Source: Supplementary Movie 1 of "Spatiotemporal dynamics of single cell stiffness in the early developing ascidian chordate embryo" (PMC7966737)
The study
The authors use atomic force microscopy to map the stiffness of single cells in living embryos of the ascidian Ciona intestinalis type A (Ciona robusta), from the fertilised egg to the stage before gastrulation, and use inhibitors and live imaging to ask what underlies it.

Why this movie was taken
It is the live-imaging companion to the stiffness maps. It shows animal hemisphere cells from the 44-cell to the 112-cell stage, with no drug treatment mentioned. Eggs were injected with lifeact-GFP mRNA, which marks actin filaments (F-actin); FM4-64 dye in the seawater stains cell membrane. Two panels: red above, green below. The supplement lists lifeact-GFP as top and FM4-64 as bottom, but the colours suggest the reverse (red FM4-64 top, green lifeact-GFP bottom); this is not certain. Confocal stacks (2 µm steps) reconstructed in 3D, one every 3 min; printed clock 0 to 69 min. Scale bar 20 µm.

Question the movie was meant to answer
Where is F-actin in animal hemisphere cells, and does its level or distribution change over the cell cycle?

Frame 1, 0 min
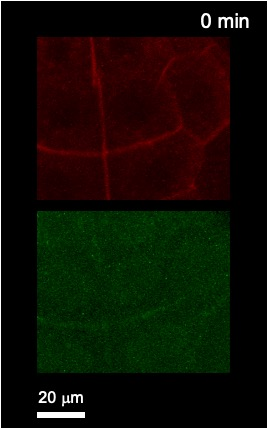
These are blastomeres on the animal side of a *Ciona* embryo, large cells descended mostly towards epidermis and anterior neural tissue. They cleave on an invariant schedule without growing between divisions, so each round partitions existing cytoplasm into smaller cells. Under each plasma membrane lies an actomyosin cortex that generates tension. In animal cells generally, this cortex is remodelled at mitosis, and a contractile ring then cuts the cell in two. Cortical actin is therefore an obvious candidate for setting stiffness, and the experiment asks whether F-actin rises, falls or relocates as these cells cycle.

At the 44-cell stage the cells are broad and tightly apposed, some about 30 µm or more across. Their shared membranes are clear in what is probably the FM4-64 panel, and four cells meet almost at a cross, perhaps where the midline intersects another early cleavage plane. Probable lifeact-GFP is mostly diffuse, with only weak enrichment along one of these contacts, so cortical F-actin is low or the reporter is still dim. No furrow is evident, and several cells hold a rounded patch poor in FM4-64, probably the nucleus excluding the dye. The cells therefore look to be between divisions, though no chromatin marker confirms it. In the known lineage, vegetal cells divide first here, so these animal cells should divide soon.

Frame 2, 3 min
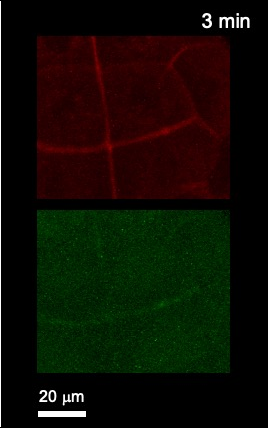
The animal blastomeres are still undivided, but their outer faces are spreading. The cell beside the four-way contact widens: its contact with the lateral neighbour lengthens from about 33 to 39 µm and straightens, as its far corner moves outward by roughly 6 µm while the four-way contact moves only about 2 µm. In ascidian embryos at the 32- to 44-cell stages, apical surfaces expand as cells approach and enter mitosis, with partial rounding (PMC5319837), so this spreading may be an early step towards division. The probable nuclear patches are still visible, so the cells are probably not in mitosis yet. A slight roll of the embryo could also contribute. A faint boundary now meets that lateral contact in FM4-64, but it could be an existing contact coming into view rather than a new division.

Probable lifeact-GFP is no stronger overall along the long contact, although a patch now stands out where FM4-64 is also brightest. More overlapping membrane there could explain both signals, so this does not establish actin recruitment. There is no furrow or general cortical rise, so nothing yet indicates cytokinesis.

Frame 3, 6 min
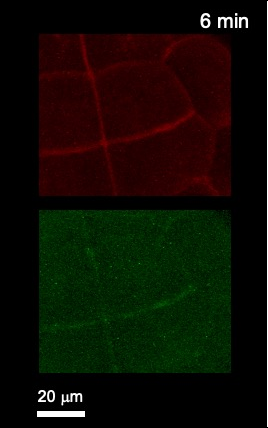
The animal blastomeres are now more clearly outlined and still look undivided, but they are probably preparing for mitosis: the rounded FM4-64-poor patches, visible at 0 and 3 min, have almost gone. Nuclei may be breaking down or sinking from the surface. FM4-64 picks out two boundaries meeting the long straight contact about 28 µm from the four-way junction, one on each side. This near mirror arrangement supports the straight contact being the embryo's midline. New cleavage membranes could look similar, but the faint boundary and its lateral corner were already present at 3 min and no ingression is visible, so these are more likely existing contacts that have gained dye or come into view.

The lateral neighbour now shows a domed outer edge. It may be rounding as cortical tension rises before mitosis, although more of its margin being captured could give the same shape.

Probable lifeact-GFP strengthens by about half along the long transverse contact, out to its lateral corner, while FM4-64 there hardly changes. It also stands out where the midline meets the newly clear boundaries. F-actin may be gathering at these older contacts, although depth could contribute. There is still no contractile ring or general cortical rise.

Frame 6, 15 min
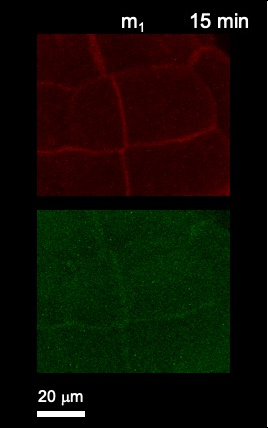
The animal blastomeres are in mitosis, and at least one is starting to divide; the printed m₁ probably marks this first mitotic phase. FM4-64 shows the lateral margins bulging by 9 min. By 15 min the midline has bowed and its segments no longer line up across the junction with the next cell pair. Cells pulling unequally on shared contacts as cortical tension rises would do this, although the whole group also shifts about 13 µm between 12 and 15 min, so a roll may contribute to the new shapes.

In the cell across the midline, a faint FM4-64 arc now lies about 20 µm from the midline, where none was seen at 6 min. One transverse contact dips where the arc meets it, and faint, near-noise spots of probable lifeact-GFP sit at both ends. This is probably a cleavage furrow forming, with a trace of its actin. The facing cell, about 39 µm wide and 30 µm along the midline, shows no furrow yet.

Probable lifeact-GFP is clear along contacts at 9 min, then fades on the transverse contact by 15 min while the midline keeps most of its signal. Junctional F-actin may be redistributing, although FM4-64 on the transverse contact dims too, so focus could explain part of it. No general cortical rise accompanies the rounding in this face-on view.

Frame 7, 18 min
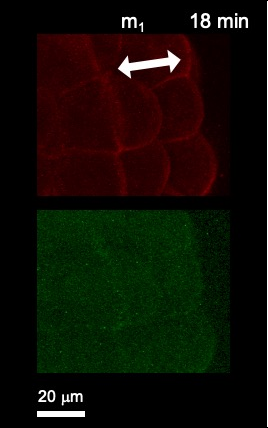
The animal blastomeres have divided: by 18 min, cells in both rows beside the midline have split into a medial and a lateral daughter. FM4-64 shows a new membrane crossing what was one cell about 40 µm wide, leaving two of roughly 20 µm each. The spindles therefore probably lay mediolaterally, as the double arrow seems to mark, along the cells' longer axis (about 39 by 30 µm at 15 min). Across the midline, a faint boundary at a similar distance shows that the mirror cell has divided too. Its furrow seemed to be forming at 15 min, when the near-side cell was still whole, so the two sides are close in time but perhaps not exactly together, as expected for a shared cell-cycle schedule with small offsets.

The new membranes bow laterally and the outer daughters are domed, as expected if the daughters are still rounded and under cortical tension. A roll may also have exposed the embryo's edge.

Probable lifeact-GFP remains diffuse, with only weak patches at midline junctions. Cytokinesis normally requires an actin ring, so on the near side it was probably missed between frames or too faint to resolve; no F-actin rise is visible face-on during this division.

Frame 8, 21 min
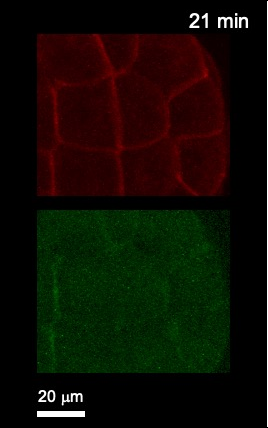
The blastomeres appear to be leaving mitosis: the rounded daughters flatten against one another, and the m₁ label is gone. In FM4-64, the domed membrane between medial and lateral daughters has straightened into angular contacts. The scalloped outer edge is now smooth, and the upper lateral daughter has widened from about 18 to 23 µm. Falling cortical tension would let adhesion spread these contacts, though a slight roll could add to the apparent widening. A clear boundary about 25 µm across the midline strengthens the case that the mirror cells divided too.

Probable lifeact-GFP now lines that boundary, with fainter bands on the matching contacts of the near side. The midline, equally bright in FM4-64, shows almost none, so membrane overlap alone does not explain the pattern. F-actin is probably concentrated at new daughter-daughter contacts, perhaps as remnants of the cytokinetic ring or new junctional actin, although contact tilt or depth could contribute. This is a local relocation, with no general cortical rise.

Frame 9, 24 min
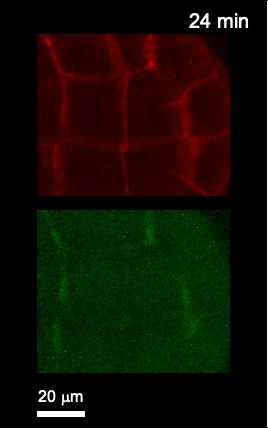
The daughter cells are settling into a flatter sheet, and probable lifeact-GFP now marks the contacts between sisters on both sides of the midline. At 21 min these bands were clear on only one side. They now lie near the middle of the sister contacts in both rows, and a similar mirror pair appears in the next row of cells. The midline and transverse contacts, though outlined by FM4-64, remain almost bare.

F-actin therefore seems selective for recently formed contacts, perhaps as cytokinetic ring remnants or actin reinforcing new adhesion. FM4-64 is also broader and brighter on several of these contacts, so tilted or overlapping membrane may exaggerate the signal.

The midline straightens, the transverse contacts realign across it, and the near-side medial daughter widens from about 21 to 25 µm. Relaxing post-mitotic cortices would allow this spreading, although the group also shifts several micrometres, so some of it may be a roll. Cortical F-actin still shows no general rise.

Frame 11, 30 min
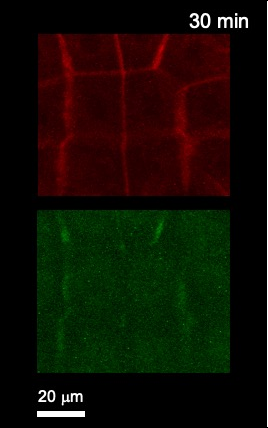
The daughter cells have entered a quiet period, probably interphase: no new furrow or rounding appears, and the rounded FM4-64-poor patches return clearly at the centre of both medial daughters, as expected of re-formed nuclei. Their contacts settle into a nearly mirror-symmetric grid. The midline is now almost straight, and the first-row transverse contact, curved at 24 min, has levelled. Relaxed, balanced cortical tension would favour this geometry, though the embryo's edge leaves view, so a roll towards a more face-on aspect also contributes. Both medial daughters narrow slightly, from about 25 to 24 µm, so the earlier widening does not continue.

Probable lifeact-GFP weakens and spreads along the sister contacts in the two nearer rows, while FM4-64 there stays strong. That suggests F-actin is dispersing from these contacts, as expected if it was partly cytokinetic remnant. In the next row, the sister-contact bands stay compact and are brightest at 27 min, perhaps because those cells lag slightly or hold stronger junctions. Tiny faint spots at midline junctions are too near noise to interpret. Cortical F-actin overall remains low.

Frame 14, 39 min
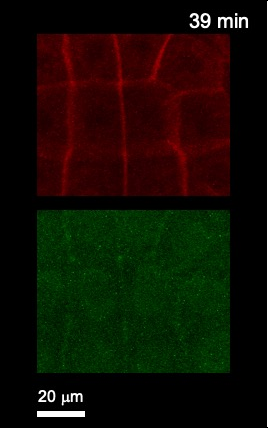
The animal cells are still between divisions, with clear rounded patches that are probably nuclei, and F-actin is leaving the sister contacts. In the next row, the compact bands of probable lifeact-GFP weaken by 33 min and are faint by 39 min. The bands in the nearer rows also fall to background. FM4-64 still outlines these contacts sharply while the diffuse lifeact-GFP over the cells rises slightly, so the membranes remain while their local F-actin enrichment is lost. The steady diffuse signal makes bleaching an unlikely cause, although depth could add to the fading. The later loss in the next row favours transient actin left from cytokinesis over lastingly stronger junctions.

The faint spot where the midline meets the transverse contact, which I dismissed at 30 min, recurs and moves with that junction, so it may be a small F-actin pool where four cells meet.

The medial daughters narrow from about 24 to 22–23 µm and seem slightly longer along the midline, perhaps through changing neighbour tension or a slight roll. No rounding or furrow yet signals the next mitosis.

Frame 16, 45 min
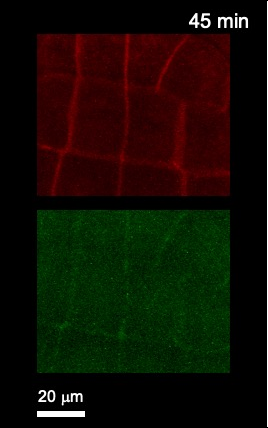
The animal cells remain undivided, probably in late interphase: no new furrow appears, but the rounded FM4-64-poor patches, still clear at 42 min, fade by 45 min, as they did before the first mitosis. The medial daughters keep their size, about 22–23 µm wide and 30 µm along the midline, so the narrowing seen at 39 min has stopped. The midline and transverse contacts turn together by roughly 7°, which indicates the embryo rotating rather than cells rearranging. One lateral cell in the next row differs: its once straight contact with the medial neighbour becomes bowed by 45 min. This could be an early sign of rounding for the next mitosis, though changing viewing angle could add curvature.

Probable lifeact-GFP now appears weakly at two junctions of the nearer transverse contact and along part of that contact, while the junction spot seen at 39 min fades. FM4-64 sharpens on the first contact and dims on the second. F-actin may therefore sit at several multicellular junctions, but depth or tilt may decide which are visible, weakening the case for one persistent pool. There is still no general cortical rise.

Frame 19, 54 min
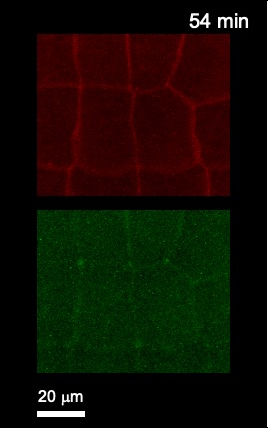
The animal blastomeres are probably entering the next mitosis. Their probable nuclear patches, already faint at 45 min, have almost gone by 48 min, before any contact bends. By 51 min FM4-64 shows the medial daughters' shared transverse contact with the next cells bowing outward in two arcs that meet at the midline. By 54 min the midline and both sister contacts have kinked, and the midline segments no longer line up across the other transverse contact. These distortions resemble those before the first division and fit cells gaining cortical tension and internal pressure at slightly different times. The medial cells also widen, from about 23 to 25–26 µm by 51 min, and lengthen to about 34 µm along the midline, as apical expansion would do, though a roll could add to this. No new membrane shows division yet.

Probable lifeact-GFP moves from one transverse contact's junctions to the other's by 51 min as FM4-64 shifts similarly, favouring depth over actin relocation. Junctional spots persist without a cortical rise in this face-on view, so rounding may rely on myosin or on how cortical actin is arranged.

The bowed lateral contact I flagged at 45 min straightens by 51 min, so it was probably not early rounding.

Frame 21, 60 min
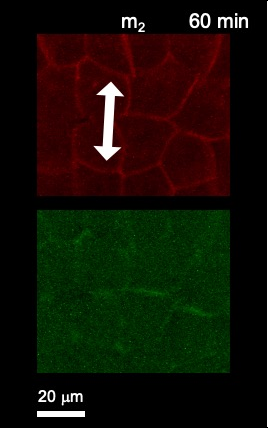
The animal blastomeres divide again, but not all along the same axis. By 57 min, when m₂ appears, the medial cells beside the midline have lengthened along it, from about 34 to 40 µm, and the right one is indented midway on both sides, probably a furrow starting. By 60 min a new FM4-64 membrane joins these indentations, leaving daughters roughly 20–24 µm long, and its lateral neighbour has also split. Across the midline, two rounded daughters face each other beside a notch, probably the cleavage furrow. These spindles therefore probably lay along the midline, at about 90° to the first division.

The next row does the opposite. Its medial cells stretch mediolaterally, from about 23 to 36 µm by 57 min, and by 60 min a faint new membrane parallel to the midline splits each, repeating the first orientation. In both rows the cut crosses the direction of elongation, although a roll may exaggerate the stretch. In other ascidian work, spindles align with the longest axis of the apical surface at metaphase, and some cells divide parallel to their mother's spindle (PMC5319837).

Probable lifeact-GFP forms bands on the new membranes of the nearer row, while most older contacts stay faint despite FM4-64. F-actin is thus concentrated at division sites, as late ring or new-junction actin, without a general cortical rise. This strengthens the view that the bands after m₁ were linked to cytokinesis.

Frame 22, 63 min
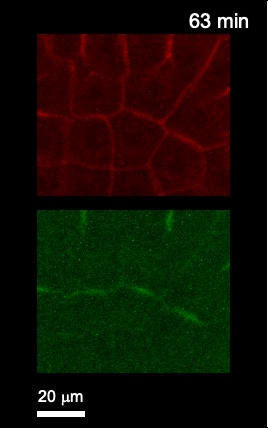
The blastomeres finish cytokinesis and begin leaving mitosis: m₂ is gone, rounded FM4-64-poor patches, probably re-formed nuclei, return in the daughters, and the notch between the left medial daughters has become a continuous FM4-64 membrane, confirming it was a furrow. The rounded daughters press together, and their arced contact with the row behind flattens, probably as cortical tension falls and adhesion spreads. The sister contacts do not meet across the midline. An oblique contact about 8 µm long separates them, so one pair of diagonally opposite daughters touches, probably because the furrows formed at slightly different levels.

Probable lifeact-GFP now marks sister contacts on both sides, including the former notch, while the midline is nearly bare despite strong FM4-64. F-actin therefore appears where a furrow has just closed, as after m₁. In the next row, the two membranes that formed parallel to the midline by 60 min now carry the brightest bands of all, and their FM4-64 has strengthened. New mediolateral sisters there are thus gathering F-actin in the same way, although division lies at right angles to that in the nearer row. There is still no general cortical rise.

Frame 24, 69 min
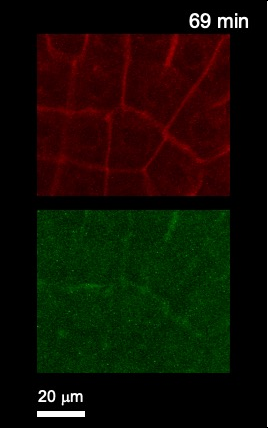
The daughter cells have left mitosis and are settling into early interphase, losing the F-actin gathered where they divided; rounded FM4-64-poor patches, probably re-formed nuclei, are now clear in many of them. Probable lifeact-GFP bands on the sister contacts contract to their middles by 66 min and are mostly faint by 69 min; the left medial band lasts longest. Some of the corresponding FM4-64 contacts blur, so depth may contribute. But in the next row the right-hand band weakens while its membrane stays strong, favouring actin loss.

Faint lifeact-GFP remains along the forward midline segment and at several multicellular junctions, suggesting some junctional actin as in the previous interphase, though it is near noise. Contacts also straighten: the rear midline loses its bow, and the right medial-lateral junctions converge almost to a four-way point, probably as tensions rebalance. The offset across the midline persists.

Over two cycles, this movie shows transient F-actin enrichment at newly divided contacts, without a visible general cortical rise at mitosis. A face-on view cannot separate the thin outer cortex from cytoplasm beneath it, so cortical F-actin could still reorganise there. Mitotic rounding or stiffening could depend on that organisation or on myosin activity, which this reporter does not show.

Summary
Animal blastomeres divide without growing between divisions, alternating between a flat sheet in interphase and rounding in mitosis. Rounded FM4-64-poor patches, probably nuclei, give a rough clock: present at 0–3 min, lost by 6, clear again by 24–42, lost by 48, back by 63. From 0 to 9 min the cells widen, with probable lifeact-GFP on some contacts. By 15 min (m₁) contacts bow and a first furrow probably forms, and by 18 min the cells have split into medial and lateral daughters. From 21 to 30 min the daughters flatten into a near mirror-symmetric grid, while F-actin bands mark sister contacts and the midline stays nearly bare. The bands are mostly gone by 39 min. Contacts bow again at 51 to 54 min, and by 60 min, about 42 min after the first division, cells beside the midline divide along it while the next row divides mediolaterally again. F-actin appears on these new contacts and fades unevenly by 69 min. Embryo rolling contributes to some shape changes, and rising tension is inferred, not measured.

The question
The movie answers partly. It answers distribution best: probable F-actin gathers at newly formed sister contacts (21–30 and 60–66 min), then largely leaves them (39 and 69 min), while older contacts carry weaker, variable signal and junctions small spots. Repetition over two cycles, membranes that stay strong in FM4-64 as lifeact-GFP fades, and a diffuse signal that does not fall (so bleaching is unlikely) support real relocation. On level, no general rise appears face-on at rounding or division, but 3 min sampling, depth and rolling could hide modest changes. The companion movie, one section through dividing 76-cell-stage cells, adds a caution: over the 15 min to division, lifeact-GFP at the outer surface rises from about 1.2 to 1.5 times the deeper signal, while FM4-64 does not. Cortical F-actin may therefore reorganise towards the outer surface, which a face-on view blurs. That movie lists lifeact-GFP below and FM4-64 above in the same colours, so the panel identity assumed here is likely. Stiffness and myosin are not shown, so the movie cannot say what stiffens cells.

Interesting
First, division axes differ by row. The cells beside the midline divide mediolaterally, then along it; the next row's medial cells divide mediolaterally twice. Each cut crosses the direction of visible elongation where it can be seen (39 by 30 µm before the first division; 40 µm along the midline, or 36 µm across it, before the second). In ascidian embryos, spindles align with the apical long axis at metaphase (PMC5319837). Confidence in the axes is high, in the cause moderate to low. Test by imaging spindles while changing cell shape with microwells or gentle compression.

Second, sister-contact F-actin outlasts division by roughly 12–15 min after m₁, and longer in the next row, where it is also brightest. It may be ring remnant or actin strengthening new adhesion; the row difference may reflect a delay or simply more actin. Confidence is moderate that it is transient, low on its origin. Test with anillin, myosin and cadherin reporters, aligning cells by their own furrow time.

Third, second-round sister contacts do not meet across the midline, so one diagonal pair touches (63–69 min). This could be a random furrow offset or a consistent left–right bias. Confidence is high for the offset, low for meaning. Test its direction in many embryos.

